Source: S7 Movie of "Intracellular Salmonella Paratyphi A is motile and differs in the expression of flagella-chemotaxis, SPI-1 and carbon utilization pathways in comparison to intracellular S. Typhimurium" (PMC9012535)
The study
The authors compare two serovars of Salmonella enterica, Paratyphi A (SPA, a cause of enteric fever) and Typhimurium (STM, a cause of gastroenteritis), after they have entered human cells. They compare gene expression inside HeLa cells and use live-cell imaging to see where the bacteria are and how they behave in the host cell.

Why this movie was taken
Most of the imaging was done in HeLa cells; this movie looks at another host cell type, the human colonic epithelial line Caco-2, infected with wild-type SPA. Bacteria constitutively express mCherry (red). Before infection the host cells were pulse-chased with Dextran Alexa-488 (green), which labels endosomal compartments. Host cell outlines and nuclei are not labelled. Extracellular bacteria were killed with gentamicin. Caco-2 imaging was done between 3 and 5 h after infection on a spinning disc microscope. Single panel, 171 frames; the printed clock (sec.ms) runs from 0.00 to 11.90, so about 0.07 s per frame. Scale bar 10 µm.

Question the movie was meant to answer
How do wild-type SPA behave over a few seconds inside Caco-2 cells; do they change position or stay in place?

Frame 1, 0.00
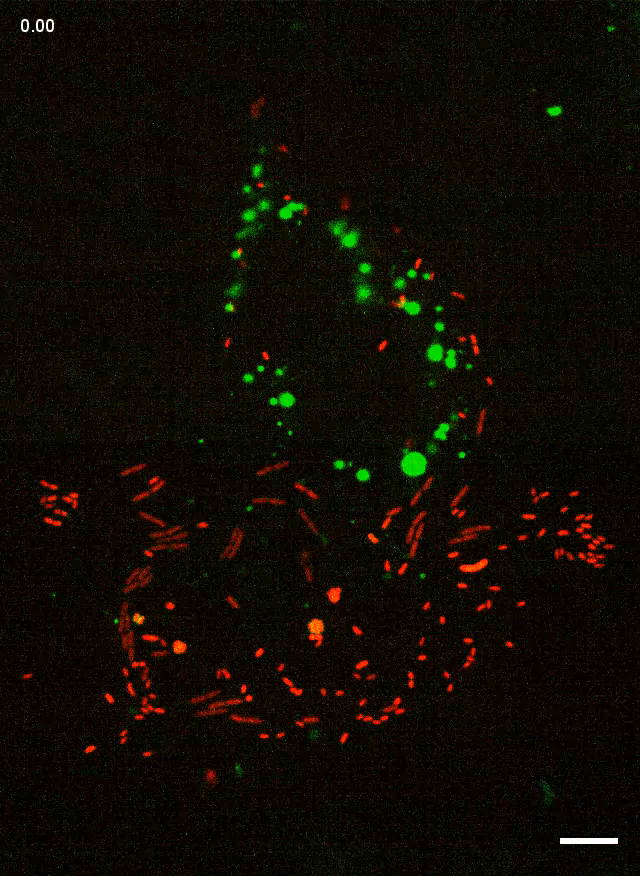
Wild-type Paratyphi A is living inside Caco-2 cells, after entry that in Salmonella is usually driven by SPI1-secreted effectors. A bacterium taken up this way starts in a membrane-bound vacuole that exchanges membrane and cargo with endosomes; some bacteria instead break out into the cytosol. Because the Dextran was chased before infection, it should mark late endosomes and lysosomes, so a bacterium in a compartment that has fused with them should overlap it. The movie asks whether these bacteria hold position or move over seconds, a timescale suited to flagellar swimming.

The infection is heavy: well over a hundred mCherry rods are present, and most lie apart from Dextran, which fills separate round endosomes, the largest about 4 µm across. That fits cytosolic bacteria, but also vacuoles that have not received Dextran. A few compact clumps show both signals, perhaps bacteria held or degraded in lysosomes, although bleed-through from very bright mCherry could contribute. The rods differ too: many are short and bright, others about 5 µm long and dimmer, often side by side, possibly growing cells diluting their mCherry. Areas free of both labels are probably nuclei. One frame cannot yet show who is moving.

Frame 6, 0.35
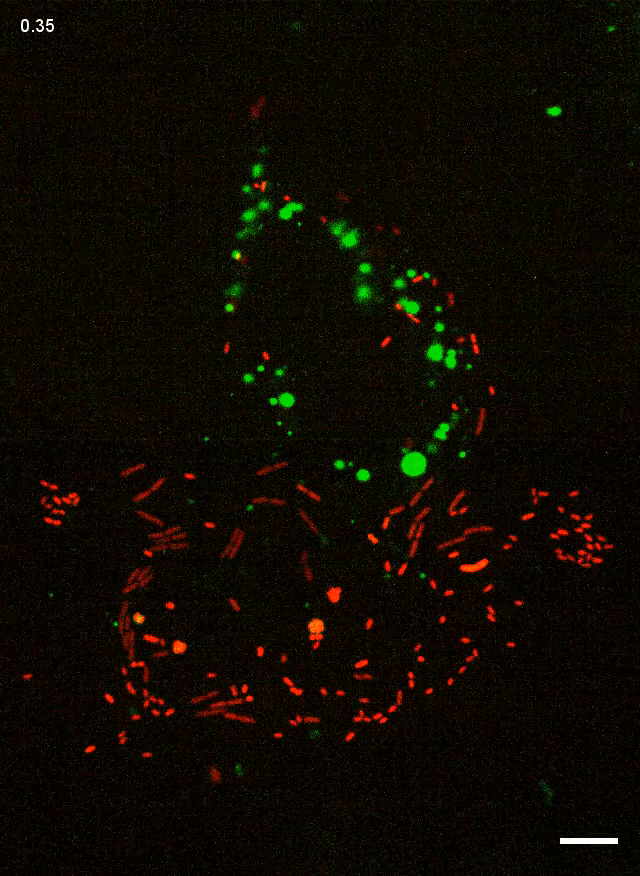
Part of the Paratyphi A population is swimming, while the rest stays where it was. Many of the short, mCherry-bright rods step along and turn over this third of a second, especially in the lower, Dextran-poor region. One, near the uppermost endosomes, seems to run about 7 µm if it is the same cell throughout, or roughly 20 µm/s. That is the range of flagellar swimming, too far for diffusion of a bacterium and far faster than actin or microtubule transport usually carries cargo. Flagella are not labelled, so the motor is inferred. Cell movement or drift cannot explain it, because the Dextran endosomes beside the swimmers stay put.

Runs of this length would not fit inside a snug vacuole, so the swimmers are probably cytosolic. Most long, dim rods barely move, as do the mixed-signal clumps, and many short rods in the lateral groups also hold position. The long rods are not all immobile: near the larger lateral group, two that overlapped slide in opposite directions along their axes, one by about 1.7 µm and the other by less than 1 µm, until they lie nearly end to end. Those that stay still may lack working flagella or be confined; immobility alone does not show a vacuole.

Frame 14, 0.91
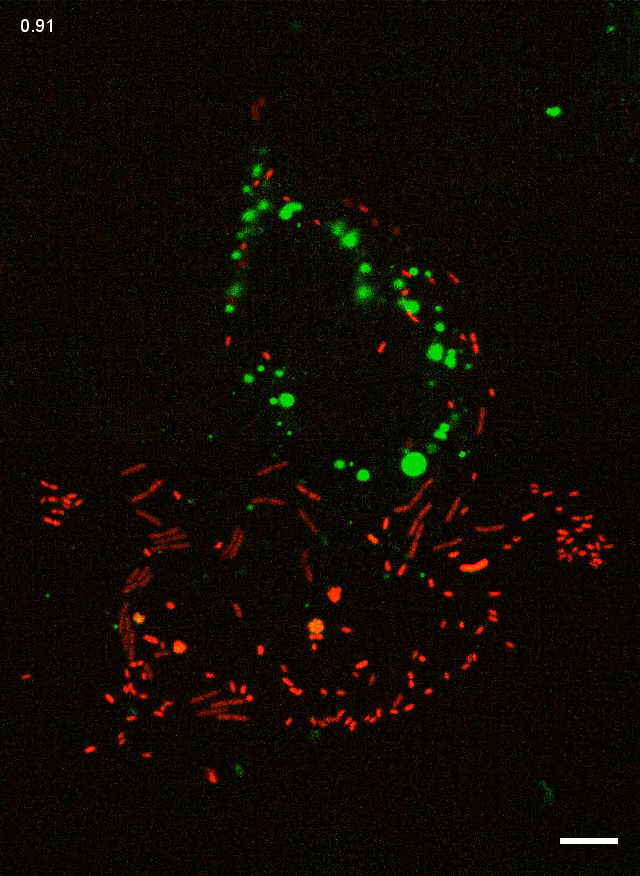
Paratyphi A keeps swimming in short runs separated by pauses and turns, as flagellated cells meeting obstacles might. One mCherry-bright rod swings from upright to sideways, covers about 4 µm between 0.42 and 0.70 (roughly 14 µm/s), then sits beside the central mixed-signal clump. Two more thread between long, dim rods that barely move, so the difference is between neighbouring bacteria rather than regions. Whether those pauses are tumbles or collisions with organelles and cytoskeleton is not visible.

Swimmers along the lower arc shift yet stay on its curve, probably confined by the unlabelled host cell edge. Motile rods also weave among the stationary Dextran endosomes above; one small overlap there separates, so it was probably a bacterium passing over an endosome rather than one inside it. The lateral groups, which I called still, actually jostle and reorient but remain compact, perhaps through crowding or an enclosing membrane.

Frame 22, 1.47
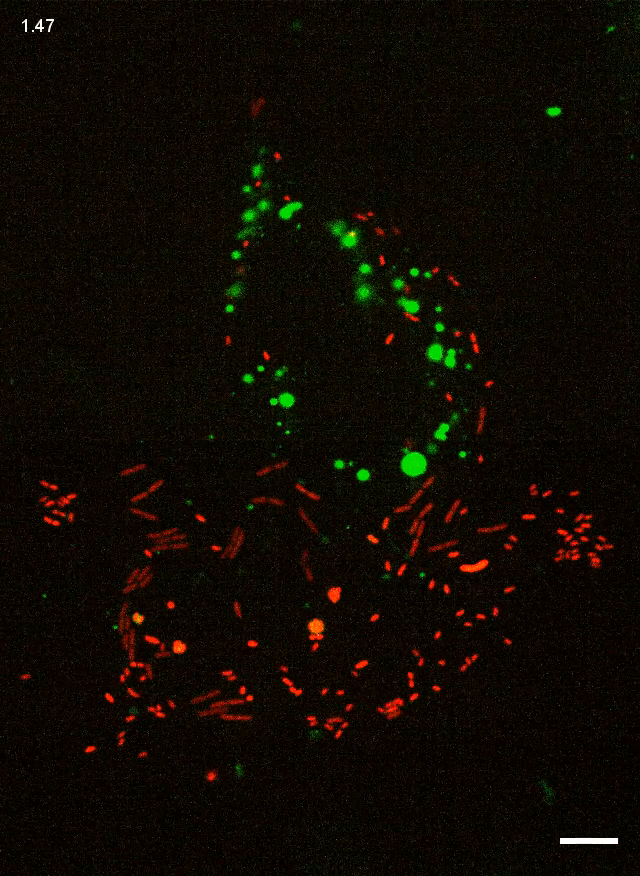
Motile Paratyphi A along the lower arc have gathered into two groups. At 0.98 they still form an almost continuous file; by 1.19 a compact knot has formed with a looser group beside it, and at 1.47 the two are separated by roughly 6 µm. Since the knot forms within about 0.2 s and then stays put while its members keep reorienting, swimmers have probably met and jammed. In other settings, swimming bacteria accumulate along walls; here an unlabelled host cell edge with pockets could similarly trap them. Active adhesion or tangled flagella are possible but not shown.

Beside the central mixed-signal clump, what appears to be the same rod moves about 5 µm by 1.19 and then pauses, showing again that contact with the clump is brief. Above, an mCherry spot now overlaps a Dextran endosome, but it appeared only around 1.26, so passage over the endosome is likelier than lysosomal delivery. The long, dim rods and Dextran endosomes hardly move, again excluding bulk flow.

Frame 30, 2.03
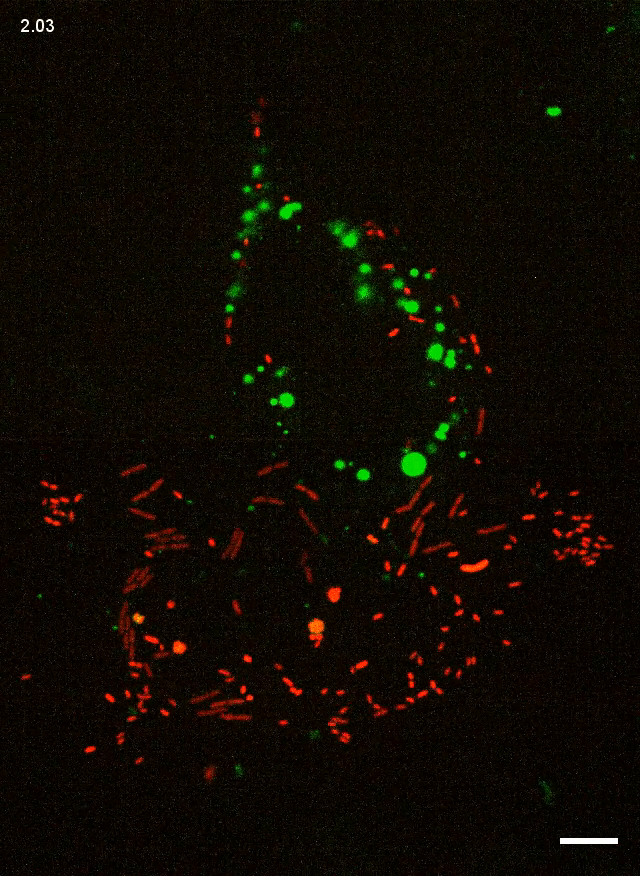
Paratyphi A's jam along the lower arc was temporary. The compact knot present at 1.47 loosens from about 1.68, and by 2.03 its rods are strung out in single file along the same curve. Stable adhesion or tangled flagella is therefore less likely than swimmers briefly blocking one another against the presumed host cell edge. The neighbouring group persists, but one rod appears to have left it by 1.68, about 5 µm away, where it then stays.

Near the tapered end of the Dextran-rich region, what seems to be one bright rod covers about 5 µm (roughly 10 µm/s) and comes to lie beyond the last endosomes, so motility probably carries bacteria into narrow parts of the cytoplasm. The mCherry spot over an endosome is gone by 1.68 while the endosome remains, supporting passage rather than lysosomal capture. Long, dim rods and mixed-signal clumps still hold position, so the population remains split.

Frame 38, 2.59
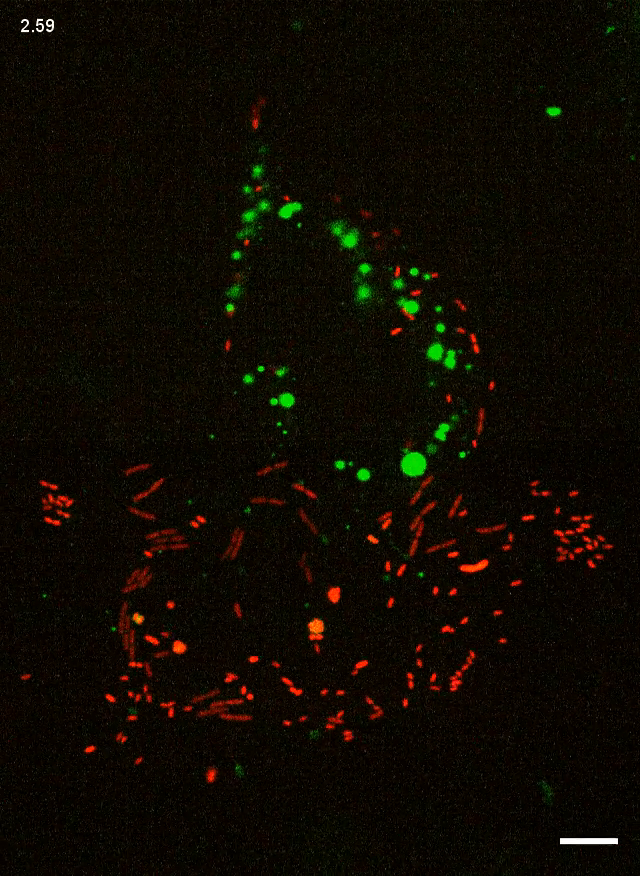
Swimming Paratyphi A keeps redistributing along the lower arc, where the file seen at 2.03 thins out and a new cluster, clearest by 2.52, gathers several micrometres up the same curve. Crowding therefore comes and goes at different places, as expected if motile cells collide along a shared boundary rather than stick at one site, although individual rods cannot be followed through the crowd.

Among the stationary long rods, two short rods approach from opposite sides, travelling about 4-5 µm each, and lie side by side by 2.52. Opposed movement next to immobile neighbours again excludes flow.

Below the arc, one bacterium sharpens and brightens within about 0.2 s, too fast for mCherry synthesis, so it probably moved into focus; brightness alone is thus a poor guide to growth state. Rods beneath the central mixed-signal clump remain, so my claim that contact there is brief does not hold for all bacteria. Dextran endosomes stay largely in place.

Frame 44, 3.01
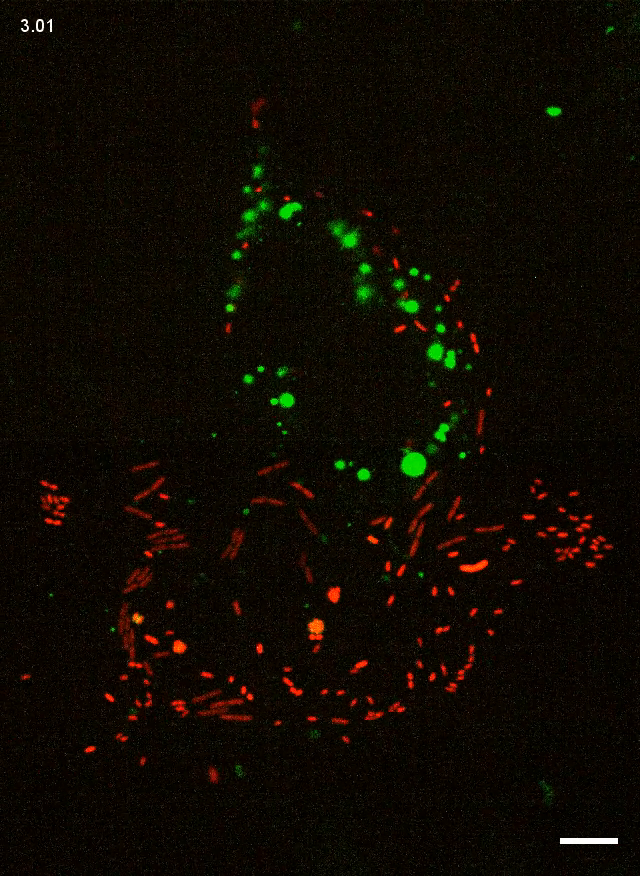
Motile Paratyphi A along the lower arc are untangling again. The knot at the lowest point of the curve breaks up from about 2.73, and by 3.01 its neighbourhood holds rods spaced out and mostly lying along the curve. The row farther up the arc loosens too. Such realignment suggests that, once unjammed, swimmers are steered by the presumed cell edge.

The two short rods that met among the long, dim ones part from about 2.73 and have left that spot by 3.01, so their pairing was an encounter, not adhesion or a dividing cell. On the far flank of the Dextran-rich region, one rod covers about 3 µm between 2.66 and 2.87 (roughly 15 µm/s), then halts short of an endosome. Another, above the arc and left of the central mixed-signal clump, moves about 2.5 µm around a small circle, completing the turn it has been making since 0.00. The circle is about 2.8 µm across and the rod always lies along it, so it is probably swimming along a curved wall: around an unlabelled round body, or along the inside of a roomy vacuole that holds no Dextran.

The bright body below the arc dims, probably leaving focus. Long rods, mixed-signal clumps, the rods beneath the central clump and most endosomes stay put.

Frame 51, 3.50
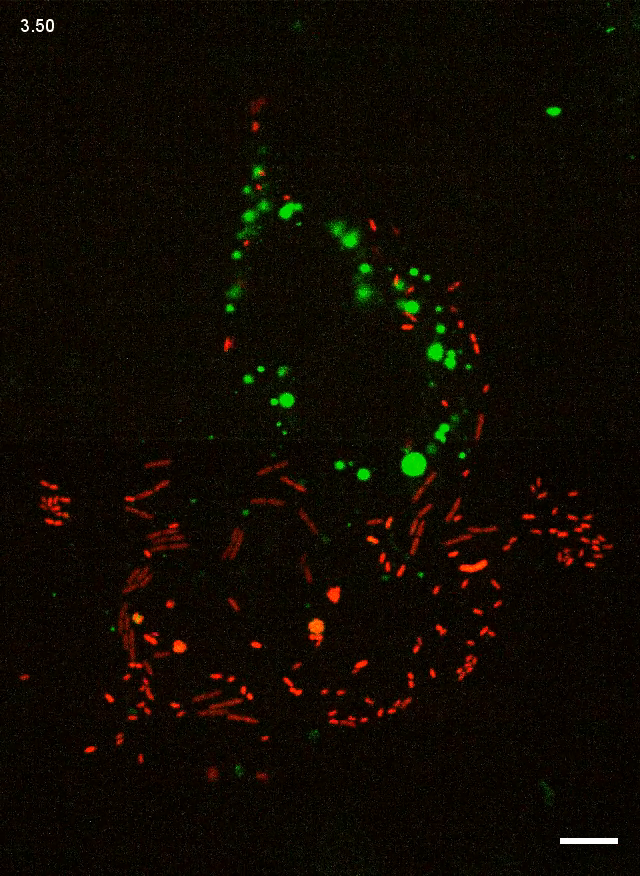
Motile Paratyphi A along the lower arc is jamming again. Several rods draw into a knot higher on the curve by about 3.22 and are still there at 3.50, while others line up end to end at its lowest part between 3.22 and 3.43. Collisions and guidance along the presumed cell edge would explain both, since knots loosen and re-form without a lasting attachment.

Swimmers elsewhere show the same encounters. One short rod travels about 4 µm to join two others beside the long rods by 3.22. The rod circling left of the central mixed-signal clump swings from upright to tilted in about 0.07 s, creeps on around its ring to about 3.43 and stalls there. Its swing follows the curve, so turning and travel go together, as expected of a cell guided by a round wall. Above, a rod now overlaps a Dextran endosome, probably in passing.

Most long, dim rods hold still, but one below the small inner endosomes slips roughly 1-2 µm along its own axis; whether it swims or is pushed is unclear. Mixed-signal clumps and large endosomes stay put.

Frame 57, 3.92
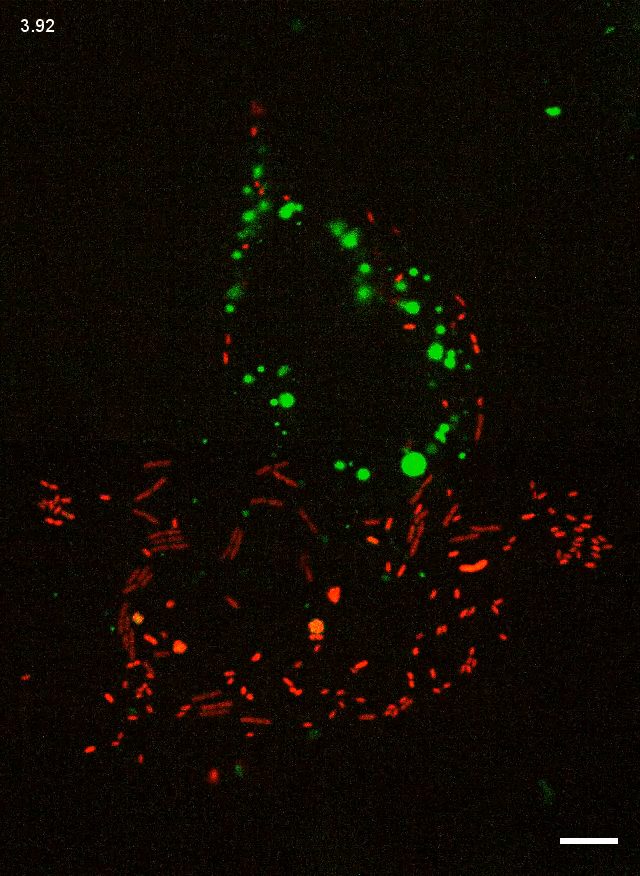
Swimming Paratyphi A can reverse as well as turn. On the flank of the Dextran-rich region, two overlapping short rods separate: one stays near its place, while what appears to be the same partner runs about 6 µm toward the long rods by 3.71, then returns about 4 µm along the same narrow track by 3.92. Flagellated bacteria elsewhere can back out of tight spaces by switching their motors; rebound from an obstacle is also possible. Transport along a filament would not explain this speed.

The circling rod left of the central mixed-signal clump reverses too. It goes back around the same ring by nearly a third of a turn by 3.92, its last step at about 20 µm/s, so its earlier stall did not mean lost motility.

On the lower arc, the end-to-end file breaks up, and a small knot forms a little higher on the curve by 3.92. The older knot loosens, so jams remain temporary. Near the taper, mCherry overlaps a Dextran endosome between 3.57 and 3.71 but has cleared by 3.92, favouring passage over lysosomal capture. The long rod below the small inner endosomes slides about another 1.7 µm along its axis (roughly 4 µm/s) until its tip meets a partner. Other long rods, clumps and large endosomes stay put.

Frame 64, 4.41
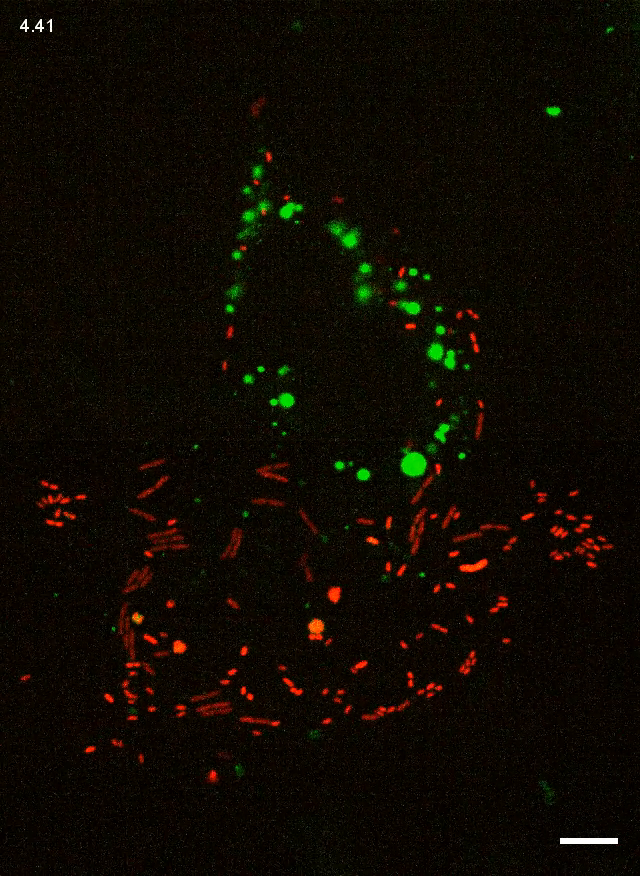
Motile Paratyphi A reaches crowded groups as well as leaving them. A short rod about 4 µm outside the smaller lateral group has apparently joined its edge by 4.41, so an enclosing membrane, which I had suggested for these groups, is now less likely there, and crowding or a confining cell edge more so. On the lower arc, the knot seen at 3.92 stretches into a nearly end-to-end file by 4.27, again consistent with swimmers aligning along a boundary.

At the taper, what seems to be one rod holds until 3.99, then runs about 5 µm back toward the endosomes by 4.27 (roughly 18 µm/s) and pauses. This narrow part is therefore not a one-way trap. On the flank, two rods meet at 3.99 and part again by 4.06, either passing or rebounding. Another swimmer halts between the largest Dextran endosome and a long rod; it abuts that compartment without visibly entering it.

The long rod that met its partner below the small inner endosomes keeps sliding, by nearly 2 µm, until the two tips meet in a V. Most other long rods, mixed-signal clumps and large endosomes stay put.

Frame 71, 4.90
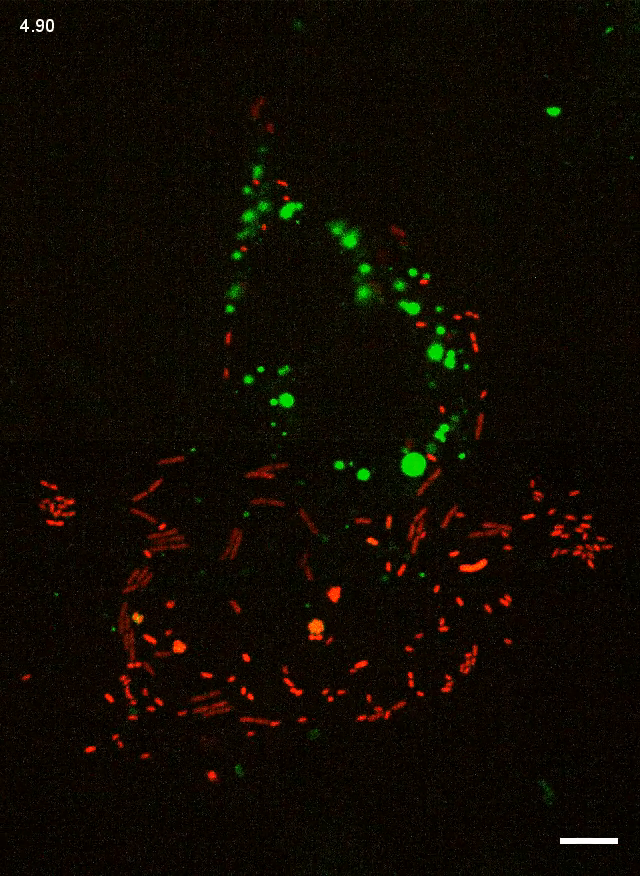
More of the long, dim Paratyphi A cells now slide, so only part of the long-rod population is stationary. Near the smaller lateral group, one slides about 3 µm along its axis while a neighbour shifts slightly the opposite way; on the far side, another advances 2-3 µm to lie beside its partner. One arm of the V-shaped pair also slips and swings until the two nearly align. Opposed directions argue against flow, so some long cells may swim slowly, perhaps with more drag or fewer flagella per length, though pushing by neighbours remains possible.

The short rod abutting the largest Dextran endosome pivots and creeps around its rim without deforming or entering it, supporting a cytosolic position. At the taper, another runs about 5 µm back toward the tip and dims, probably leaving focus. On the lower arc, the file breaks into spaced rods and a small cluster. Mixed-signal clumps and large endosomes stay put.

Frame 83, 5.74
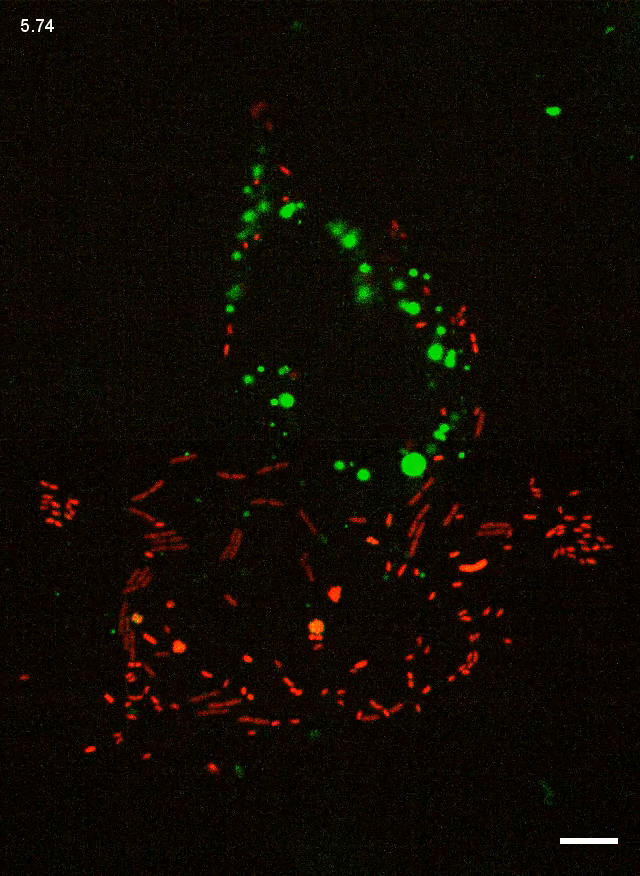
Motile Paratyphi A is shuttling through the narrow cytoplasm around the Dextran-rich region. What seems to be one short rod near the taper travels about 9 µm past the uppermost endosomes by 5.32, dims there (probably leaving focus), then comes back between 5.46 and 5.74. If it is the same cell, that is about 30 µm/s, still within flagellar swimming and well beyond usual motor-driven cargo transport. Reversal or rebound could explain the return. On the opposite flank, two rods meet by 5.04 and remain close together.

The long, dim cells again prove mobile. One slides some 4-5 µm along its axis between 4.90 and 5.60, leaving a partner that barely moves, so pushing by that neighbour is unlikely to be the whole cause. This supports slow swimming, though its flagella are not seen.

A knot on the upper part of the lower arc persists while its members rearrange, so some jams outlast others. A rod settles beneath the central mixed-signal clump, which, like the endosomes, stays put.

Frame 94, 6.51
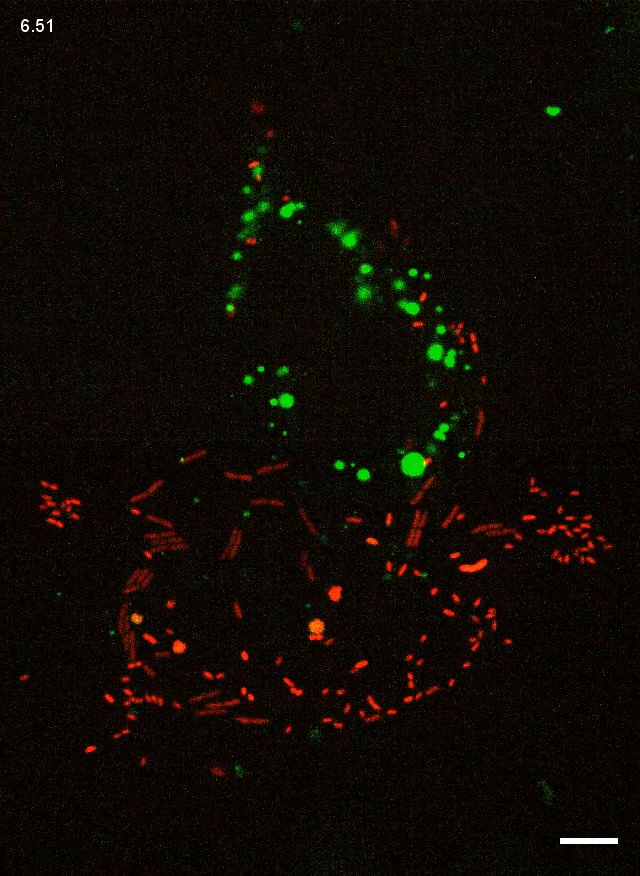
Motile Paratyphi A on the lower arc clears one jam and briefly forms another. The knot I called longer-lasting at 5.74 strings out by 5.88, rods crowd farther up the curve by about 6.23, and by 6.51 they are spaced along the arc again. Even persistent knots are therefore probably traffic, not attachment.

The long, dim cells keep sliding in place. A staggered pair below the largest Dextran endosome draws level, each shifting about 1-2 µm, while a parallel pair near the larger lateral group slips out of register. Such opposed sliding fits slow swimming or mutual pushing, not flow.

At the taper, a short rod crosses about 5 µm between 5.74 and 6.02 (roughly 18 µm/s), then stops for half a second. Two others come to overlap Dextran endosomes by 6.37: one after moving up the opposite flank, the other creeping onto the rim of the largest. Because both had just arrived and the endosomes keep their shape and position, contact or overlap in projection is likelier than delivery into the lumen.

